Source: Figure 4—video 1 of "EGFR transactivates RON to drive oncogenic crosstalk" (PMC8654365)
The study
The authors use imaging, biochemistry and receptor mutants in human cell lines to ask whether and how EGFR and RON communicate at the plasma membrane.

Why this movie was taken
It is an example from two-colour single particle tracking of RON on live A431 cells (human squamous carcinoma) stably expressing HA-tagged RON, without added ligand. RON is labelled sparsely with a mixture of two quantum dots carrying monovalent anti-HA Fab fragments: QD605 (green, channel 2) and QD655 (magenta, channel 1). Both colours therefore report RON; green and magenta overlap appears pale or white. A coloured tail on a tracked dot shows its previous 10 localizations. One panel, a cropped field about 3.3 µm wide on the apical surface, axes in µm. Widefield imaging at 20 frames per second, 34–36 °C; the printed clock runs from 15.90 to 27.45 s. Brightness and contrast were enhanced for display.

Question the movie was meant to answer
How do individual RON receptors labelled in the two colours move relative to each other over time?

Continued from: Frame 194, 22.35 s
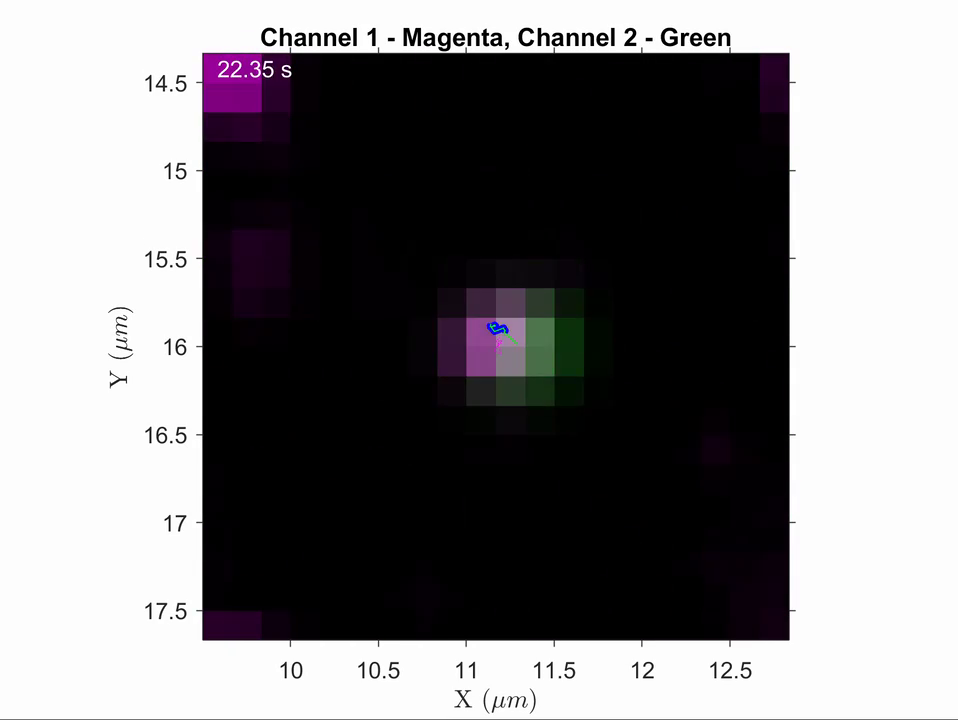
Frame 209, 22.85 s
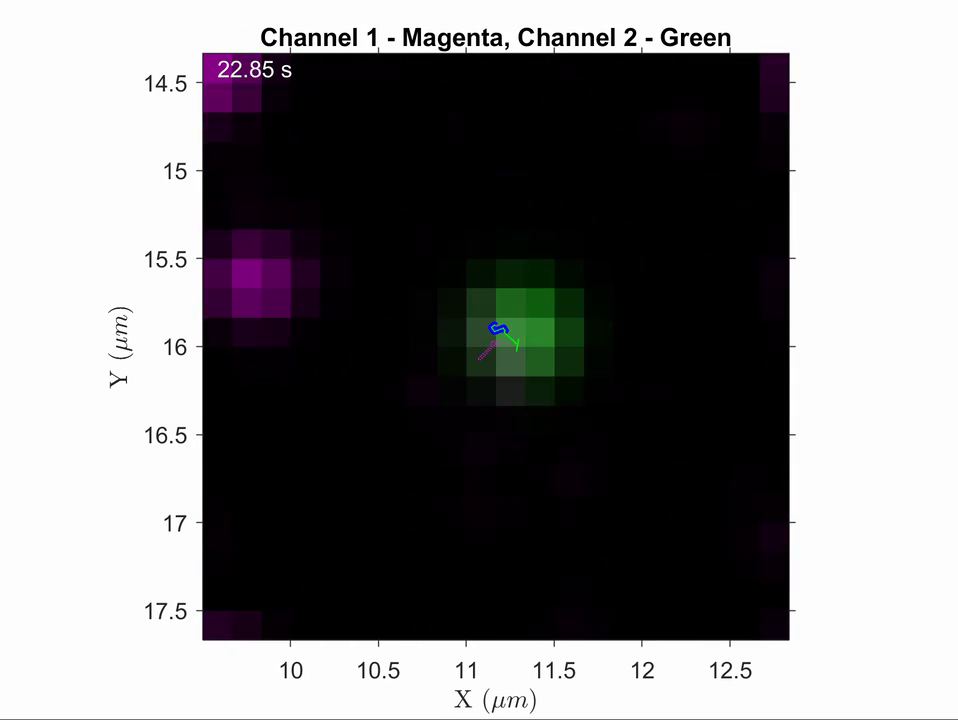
The two central RON receptors loosen their association without yet parting, nearly 7 s after the movie began. QD655-RON moves away first: by 22.55–22.60 s it lies diagonally from QD605-RON at 0.25–0.28 µm, several times their earlier spacing, and their previously compact tracks splay. It then swings back, to about 0.17 µm at 22.65 s and about 0.1 µm by 22.80–22.85 s. The matched displacements of the first six seconds are gone, so a complex has probably come apart while a corral or cluster keeps both receptors nearby. Localization error is far smaller than this excursion.

QD655 weakens from about 22.70 s to roughly half its usual strength, so its position is less precise, but it can still be followed beside its partner at 22.85 s. The QD655-RON brightening more than 1 µm away is not the escaped partner: it was already faintly visible while the pair's QD655 was bright, and probably recovered from blinking. The edge QD655-RON stays near its usual place.

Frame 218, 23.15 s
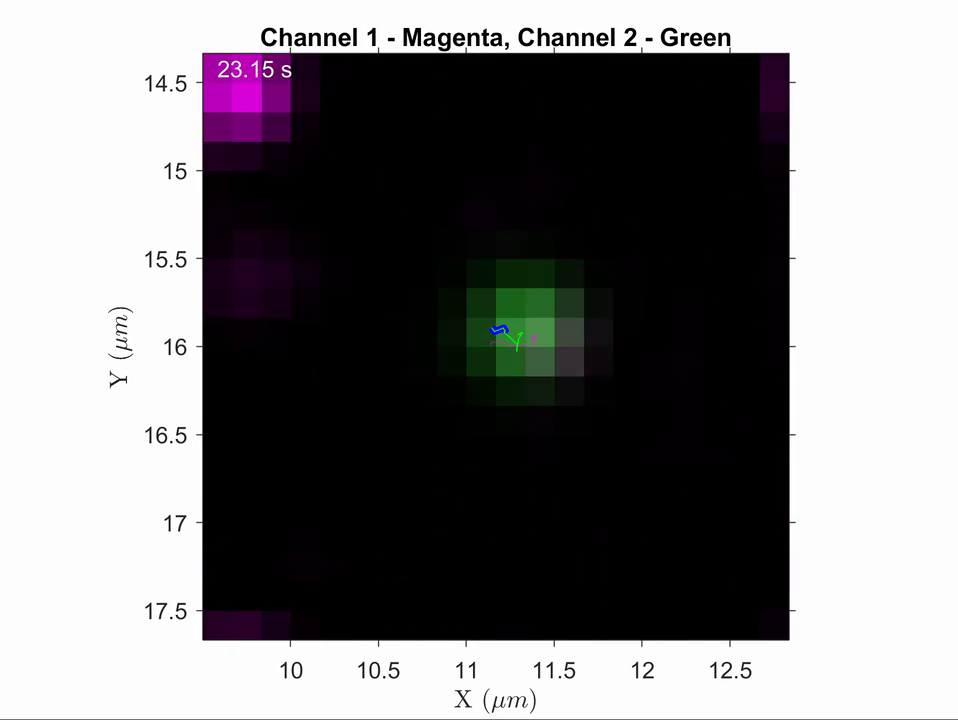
The two central RON receptors still have not parted after about 7.25 s, but QD655-RON has changed sides within their shared zone. Last weakly seen on one flank of QD605-RON at 22.85 s, it brightens again by 22.90 s, overlapping QD605-RON's lower part, then lies on the opposite flank from 22.95 s. Its track spans roughly 0.3 µm, whereas QD605-RON moves only about 0.1 µm. By 23.15 s, the tracked positions are again about 0.1–0.2 µm apart.

A rigid complex would hardly allow this, so two receptors sharing a small corral or cluster now seem likelier, with any direct contact loose or intermittent. Because the crossing began while QD655 was weak, localization error or replacement by another labelled RON remains possible, though none is seen approaching.

The other QD655-RON, more than 1 µm away, dims sharply by 22.90 s but stays faintly in place, supporting blinking. The edge receptor likewise dims, then brightens by 23.05 s near its old site.

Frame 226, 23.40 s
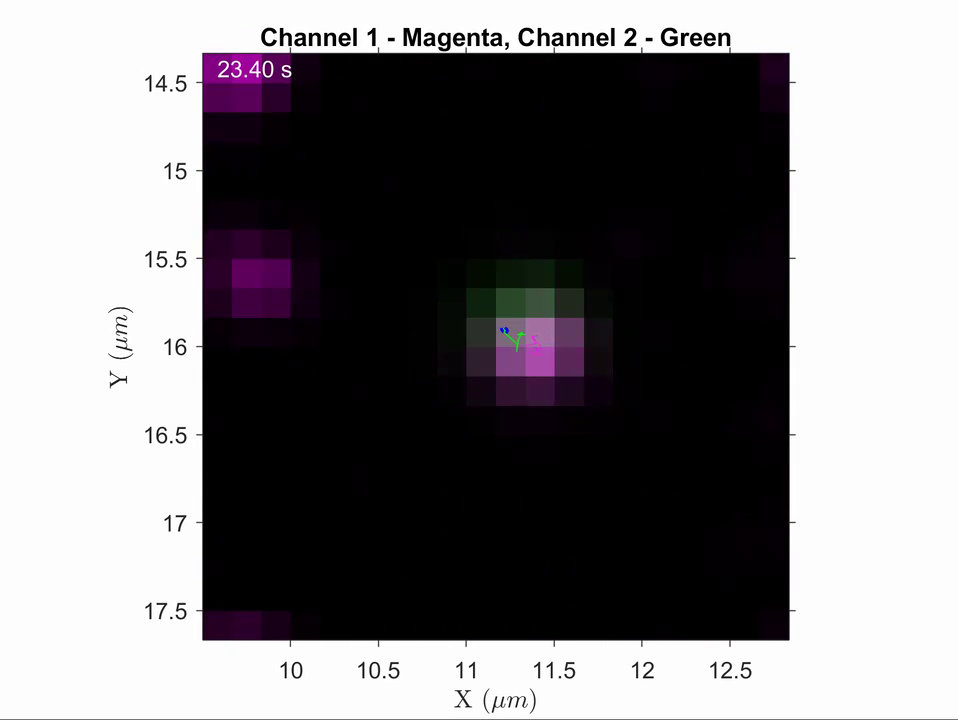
The central RON pair stays together, now for about 7.5 s if the same receptors have been followed, and settles after its recent jostling. QD655-RON is weak at 23.15 s, but by 23.25 s it shines strongly from the flank it had just reached, and it holds that lower side through 23.40 s, roughly 0.10–0.15 µm from QD605-RON. The quick recovery in place fits blinking. Because the dot is now bright, its new position is probably real rather than an error from weak signal, although a swap with another RON remains possible. QD605-RON stays detectable at every time point, dipping only briefly at 23.40 s, and wanders by no more than about 0.03 µm, so it too is held. Neither receptor escapes, and a small shared corral or cluster explains this well; the spacing is wider than the 0.05 µm of the first six seconds, so renewed tight pairing is not evident.

The other QD655-RON, more than 1 µm away, brightens again near its old site, supporting the earlier blinking interpretation, while the edge receptor dims and may be edging out of the crop.

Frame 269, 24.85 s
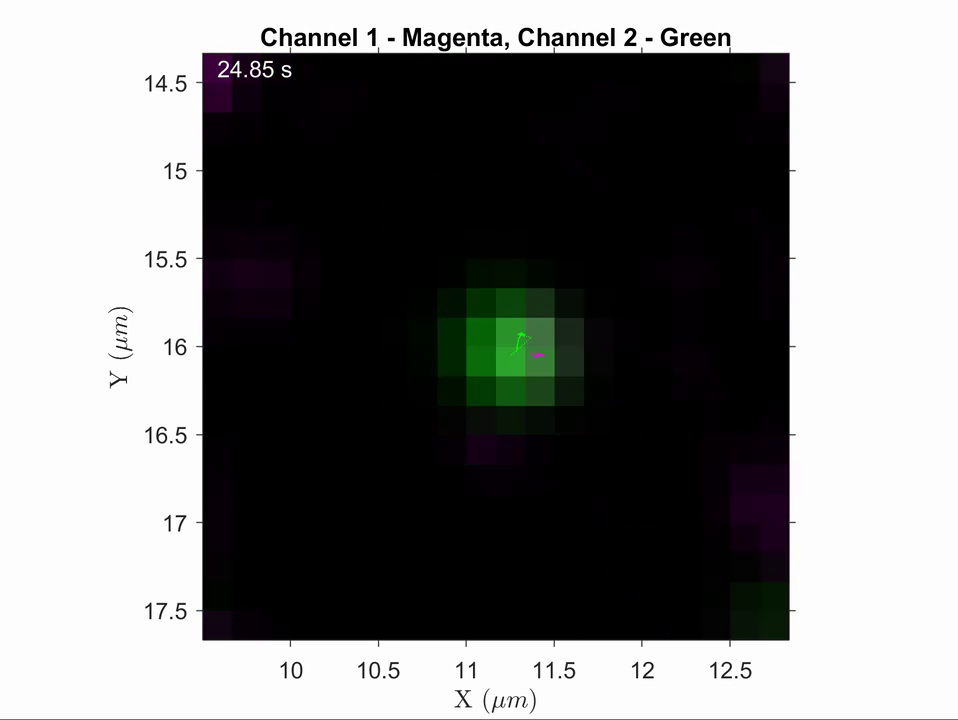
QD605-RON now changes place within the shared zone, while its partner is mostly dark. QD655-RON is lost at 23.60 s, its longest dark spell yet, shines again briefly at 24.15–24.25 s, fades until 24.55 s, and is clearly back by 24.60 s. During the first gap QD605-RON swings toward the partner's site at 23.70 s, then moves about 0.15–0.2 µm back by 23.95 s and settles by 24.05 s, roughly 0.1 µm from where it had been. It stays bright, and other QD655-RONs remain visible, so this was neither a tracking failure nor a channel-wide loss.

Each time QD655-RON returns, it lies within a few hundredths of a micrometre of its old position, which best fits blinking by a firmly held receptor; a swap with another labelled RON during the gaps is possible but less likely. The spacing, about 0.13 µm before the gap, is about 0.12–0.17 µm through 24.85 s. So one receptor moves while the other stays, as expected for two neighbours in a small corral or cluster rather than a rigid dimer, after nearly 9 s.

QD655 is weak again at 24.85 s. A very faint QD655 signal roughly 0.6 µm away may be a passing receptor or noise, and is not evidence of escape because the pair's own QD655 is still detectable.

The edge QD655-RON fades from about 24.40 s, probably leaving the crop or blinking, while the other isolated one dims in place. Faint QD655 and QD605 signals appear near the opposite corner.

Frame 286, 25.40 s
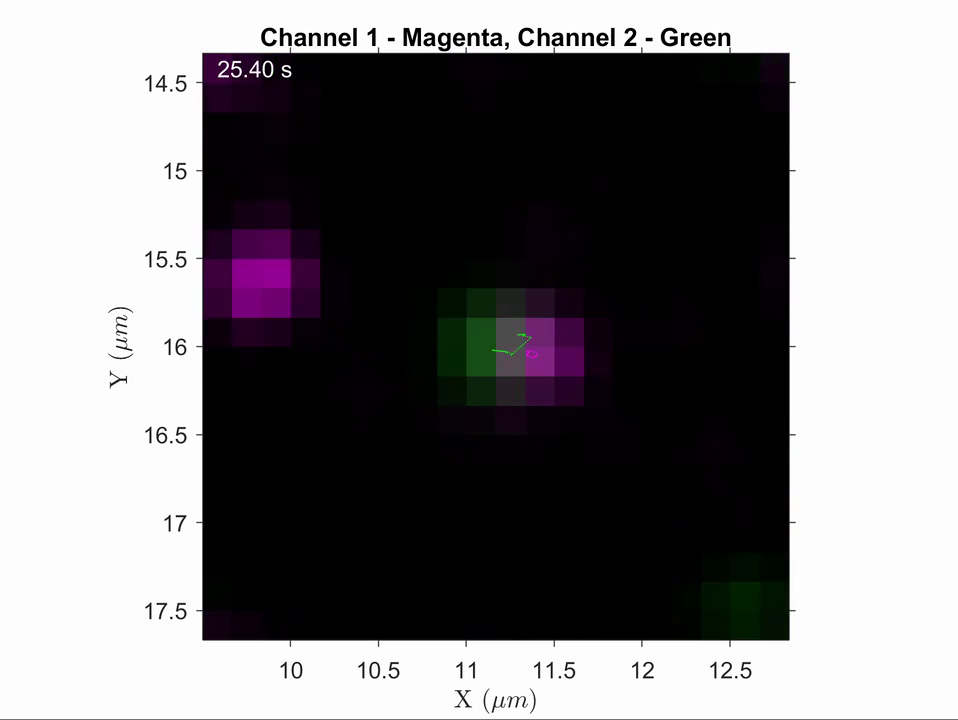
The two central RON receptors, together for about 9.5 s if the same molecules have been followed, loosen again. QD655-RON regains strong signal by 25.20 s while still overlapping its partner, about 0.12 µm away, as expected after blinking. QD605-RON then moves roughly 0.1 µm away from it within about 0.15 s, and from 25.30 to 25.40 s their positions lie about 0.25 µm apart. QD655-RON barely moves, so the displacement belongs to one receptor rather than to a complex travelling as a unit. QD605 dims by 25.40 s, making its last position less certain, but the step was complete at 25.30 s while the dot was still bright.

This again resembles two receptors wandering within a small corral or cluster. It could also be the start of separation, since the spacing is similar to that of the earlier loosening that reversed; the next positions should tell.

The QD655-RON more than 1 µm away flickers in place and is bright at 25.40 s, supporting blinking. The faint QD655 signal near the pair has vanished without any visible approach.

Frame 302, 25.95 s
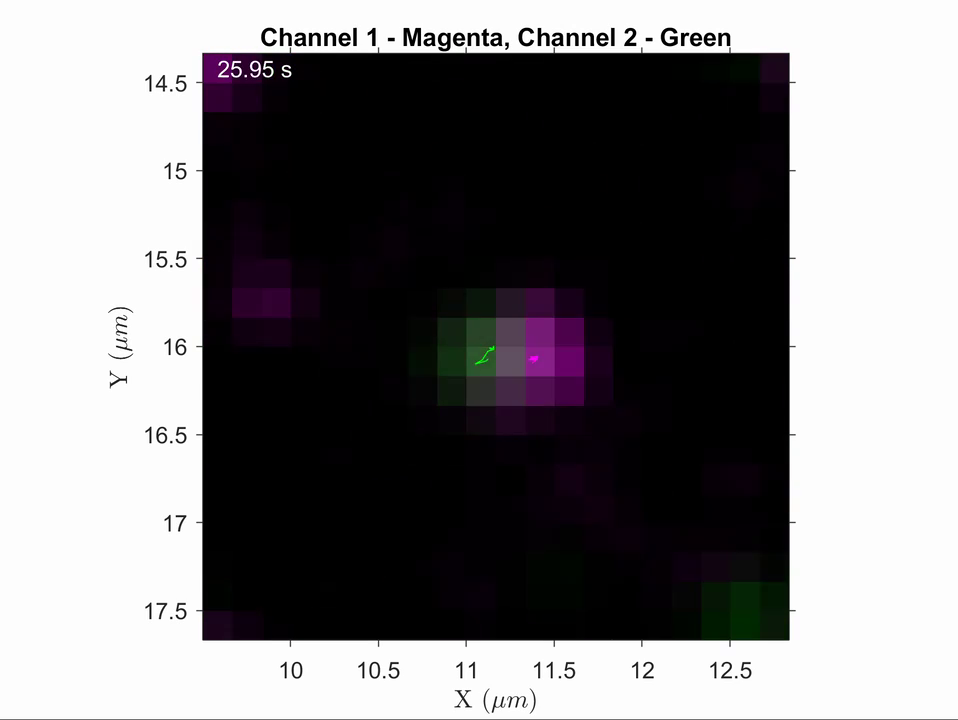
The two central RON receptors are now clearly spaced apart, and this time the loosening does not quickly reverse. QD605-RON stays on the far side from its partner through 25.75 s, then steps about 0.1 µm farther away by 25.85 s, leaving the tracked positions roughly 0.25–0.3 µm apart, the widest spacing so far. Its whole recent track lies on that side. QD655-RON, bright throughout, wanders by only about 0.05 µm, so one receptor is held tightly while the other moves.

Direct receptor-to-receptor contact is therefore unlikely at this moment, even allowing for the size of the dots and their Fabs. QD605-RON may have slipped from a complex or a tight trap that still holds its partner, yet it has not diffused away, so a somewhat larger corral or cluster could still keep both nearby after about 10 s. The next steps will show whether it escapes or returns.

The other QD655-RON flickers in place, while a faint QD605 signal appears briefly more than 1 µm away.

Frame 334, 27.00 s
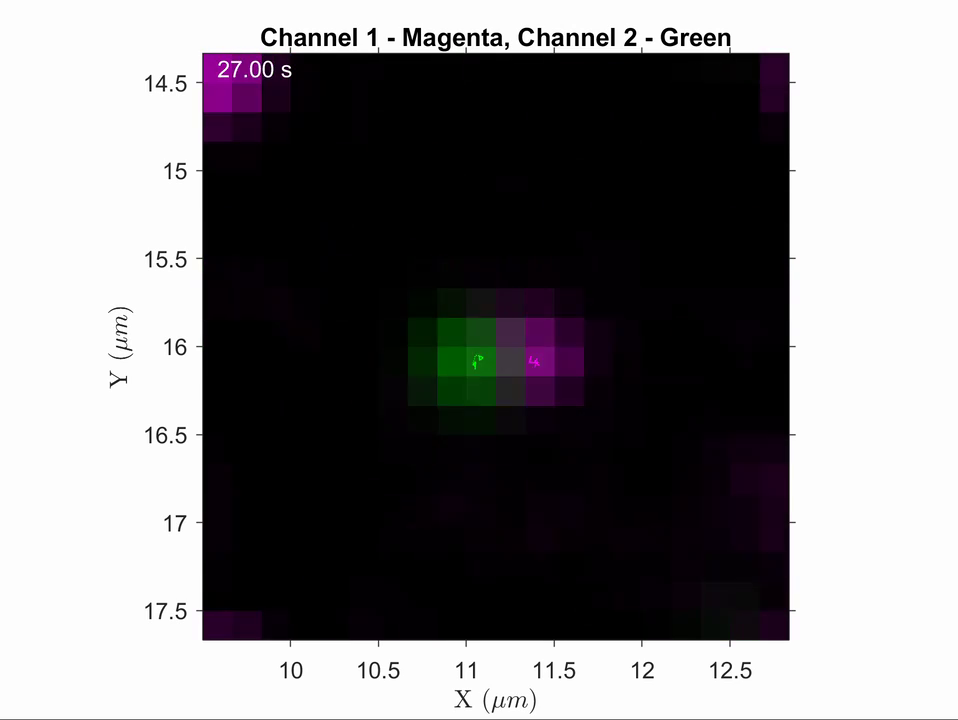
The two central RON receptors stay apart but do not disperse: QD605-RON neither escapes nor returns to its partner. For about a second their tracked positions remain roughly 0.3 µm apart, while each wanders by only about 0.1 µm or less. QD605 is bright by 26.65 s and still holds the same place, so the separation is not an error from a weak dot. Receptors in direct contact should lie within tens of nanometres, so any earlier complex between these two has probably come apart.

Free diffusion would have carried QD605-RON away by now. More likely, each receptor is held locally, perhaps in neighbouring cytoskeletal corrals, on different parts of a large cluster, or by unlabelled partners. A spacing this wide is harder to fit within one typical clathrin-coated pit.

The isolated QD655-RON wanders by about 0.2 µm and is lost by 27.00 s, probably through blinking. The edge QD655 signal was already faintly present at 26.85 s before brightening, so it need not be the same receptor having moved.

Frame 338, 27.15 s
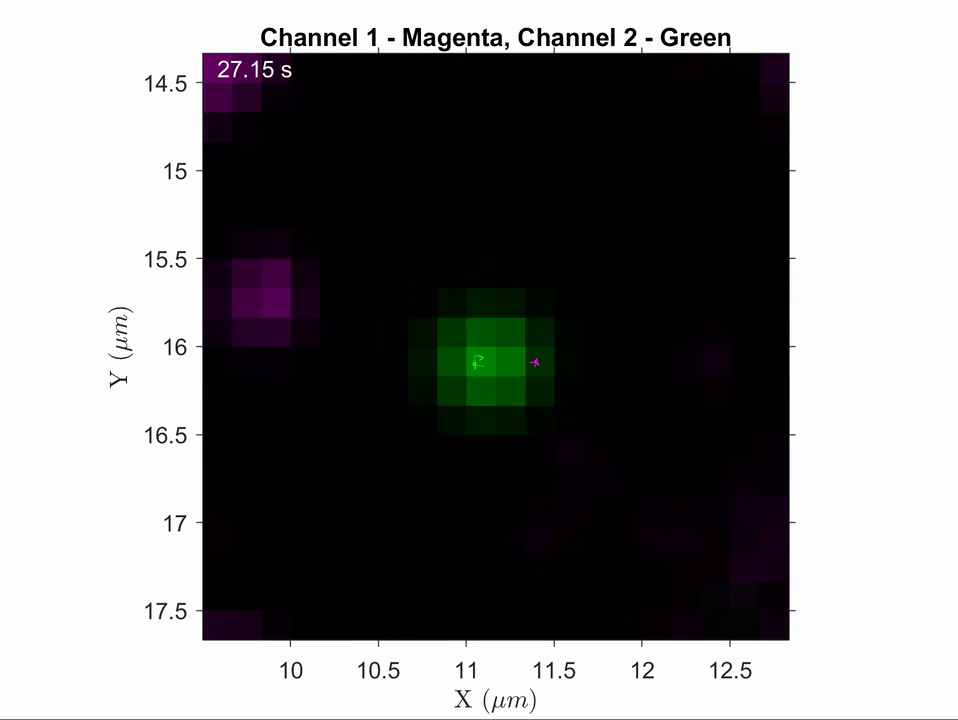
QD605-RON is now the only member of the central pair that can be seen. QD655-RON weakens sharply at its usual place by 27.05 s and is dark at 27.10 and 27.15 s, its tail unchanged because no new position is being recorded. Fading without movement fits another blink, since the edge QD655-RON is still bright at 27.10 s. Internalization is not excluded, but earlier dark spells ended with a return to this site.

A QD655 signal appears at 27.15 s about 1.5 µm from the partner's last position. A membrane receptor could hardly diffuse that far in about 0.1 s, so this is more likely the isolated QD655-RON recovering from its own blink than an escaped partner.

QD605-RON stays confined but its signal shifts by less than 0.1 µm toward its unseen partner's site. That is within its usual jitter, so it is no evidence of re-pairing; with QD655 dark, their separation cannot now be measured.

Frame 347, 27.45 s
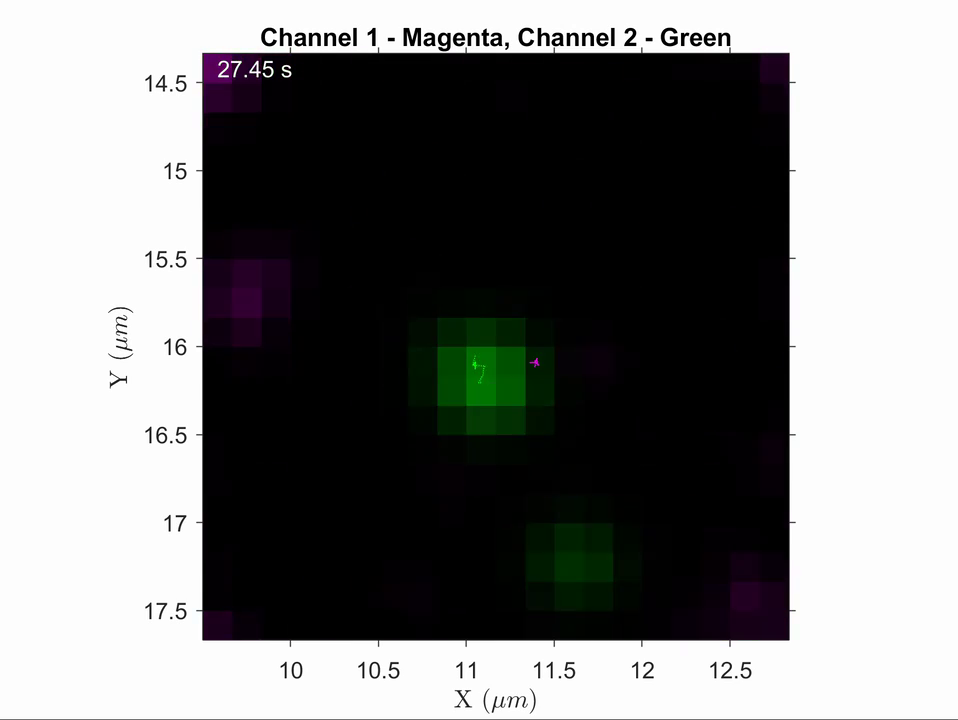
The movie ends with QD605-RON still confined and its QD655-labelled partner unseen for about 0.4 s. That dark spell is no longer than earlier ones that ended in place, so blinking remains likeliest, but no return is captured to confirm it. QD605-RON shifts about 0.1 µm by 27.30 s, roughly sideways to its partner's last site, then stays there. It therefore neither escapes nor clearly re-pairs.

Another QD605-RON appears by 27.25 s more than 1 µm away and holds its position, probably a dot switching back on, perhaps the neighbour followed earlier. The isolated QD655-RON moves about 0.1 µm away from the pair before dimming.

Taken together, two ligand-free RON receptors moved as a unit for at least 6 s, then shared a small zone more loosely for about 3 s, and finally separated to roughly 0.3 µm without dispersing. A long-lived but reversible complex, held at a site that retained both receptors after it came apart, fits this best. One pair cannot distinguish a direct dimer from a larger cluster that moved as one, nor identify what held them afterwards.

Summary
RON is a receptor tyrosine kinase whose kinase domains can activate each other when receptors pair. Here, without added ligand, a QD605-RON and a QD655-RON share one site on the apical A431 membrane. From 15.90 to 22.05 s they stay about 0.05 µm apart and their small movements match: over 0.2 s their displacements correlate at about 0.6–0.7, while the edge receptor shows no such match. Two receptors wandering independently in one fixed corral would not do this. Dark spells of QD655-RON end in place, so blinking explains them better than exchange.

From about 22.10 s the matched movement stops and the spacing doubles. It peaks at 0.25–0.28 µm near 22.60 s; QD655-RON returns, crosses to QD605-RON's other side by 22.95 s, and the two stay about 0.1–0.2 µm apart whenever both are visible until 25.20 s. QD605-RON then steps away, and the spacing stays at 0.25–0.35 µm until QD655 goes dark at 27.10 s. Neither receptor is seen to escape.

A reversible complex, formed within a larger trap or cluster, would explain this sequence. Other RON signals differ in mobility: the neighbouring QD605-RON travels about 0.4 µm in the first second and then slows, and the edge QD655-RON stays nearly fixed for over 4 s, then moves about 0.6 µm.

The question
The movie answers it for this pair. Two RON receptors in different colours move together for at least 6 s, then lose correlated motion, loosen, re-approach and separate locally without dispersing. Overlap at 15.90 s, the shared step near 18.0 s and QD655's return at 19.15 s show the association; 22.10–22.95 s shows loosening, 24.60–25.20 s renewed proximity without clearly matched movement, and 25.30–27.00 s separation.

The overlay marks the shared tail until about 22.1 s and adds no such marks later. In a companion movie of two RON receptors the same marking appears when the labels overlap and stops when they part, so it probably shows a dimer state assigned by the authors' analysis, though no legend is given. Direct contact is below the resolution, a cluster moving as one is not excluded, the association was already present when the movie began, and one pair gives no typical lifetime.

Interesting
1. The receptors remain near each other after separating. A corral, clathrin structure or larger RON cluster could retain them and favour re-pairing. I am fairly confident of the confinement, but not its cause. In other work EGFR alternates between free, confined and immobile states within seconds and gathers in clathrin-coated pits (PMC4648588). Simultaneous imaging of actin or clathrin, actin disruption and longer tracks would test this for RON.

2. QD605-RON moves away at 25.25–25.85 s while QD655-RON wanders only about 0.05 µm. The held receptor may have an unlabelled partner, RON or EGFR, or a cytoskeletal tether. This is speculative. Three-colour tracking with labelled EGFR, and EGFR-deficient cells, would help.

3. The edge QD655-RON stays nearly fixed, moves about 0.3 µm through intermediate positions at 20.35–20.50 s, pauses, then moves again by 21.00 s, as if hopping between traps. Slow movement therefore need not mean pairing with a labelled partner; matched displacement is the better test. Confidence is moderate, because it sits at the crop edge and blinks. Faster imaging with a non-blinking label, alongside a monomeric membrane-protein control, would test hopping.

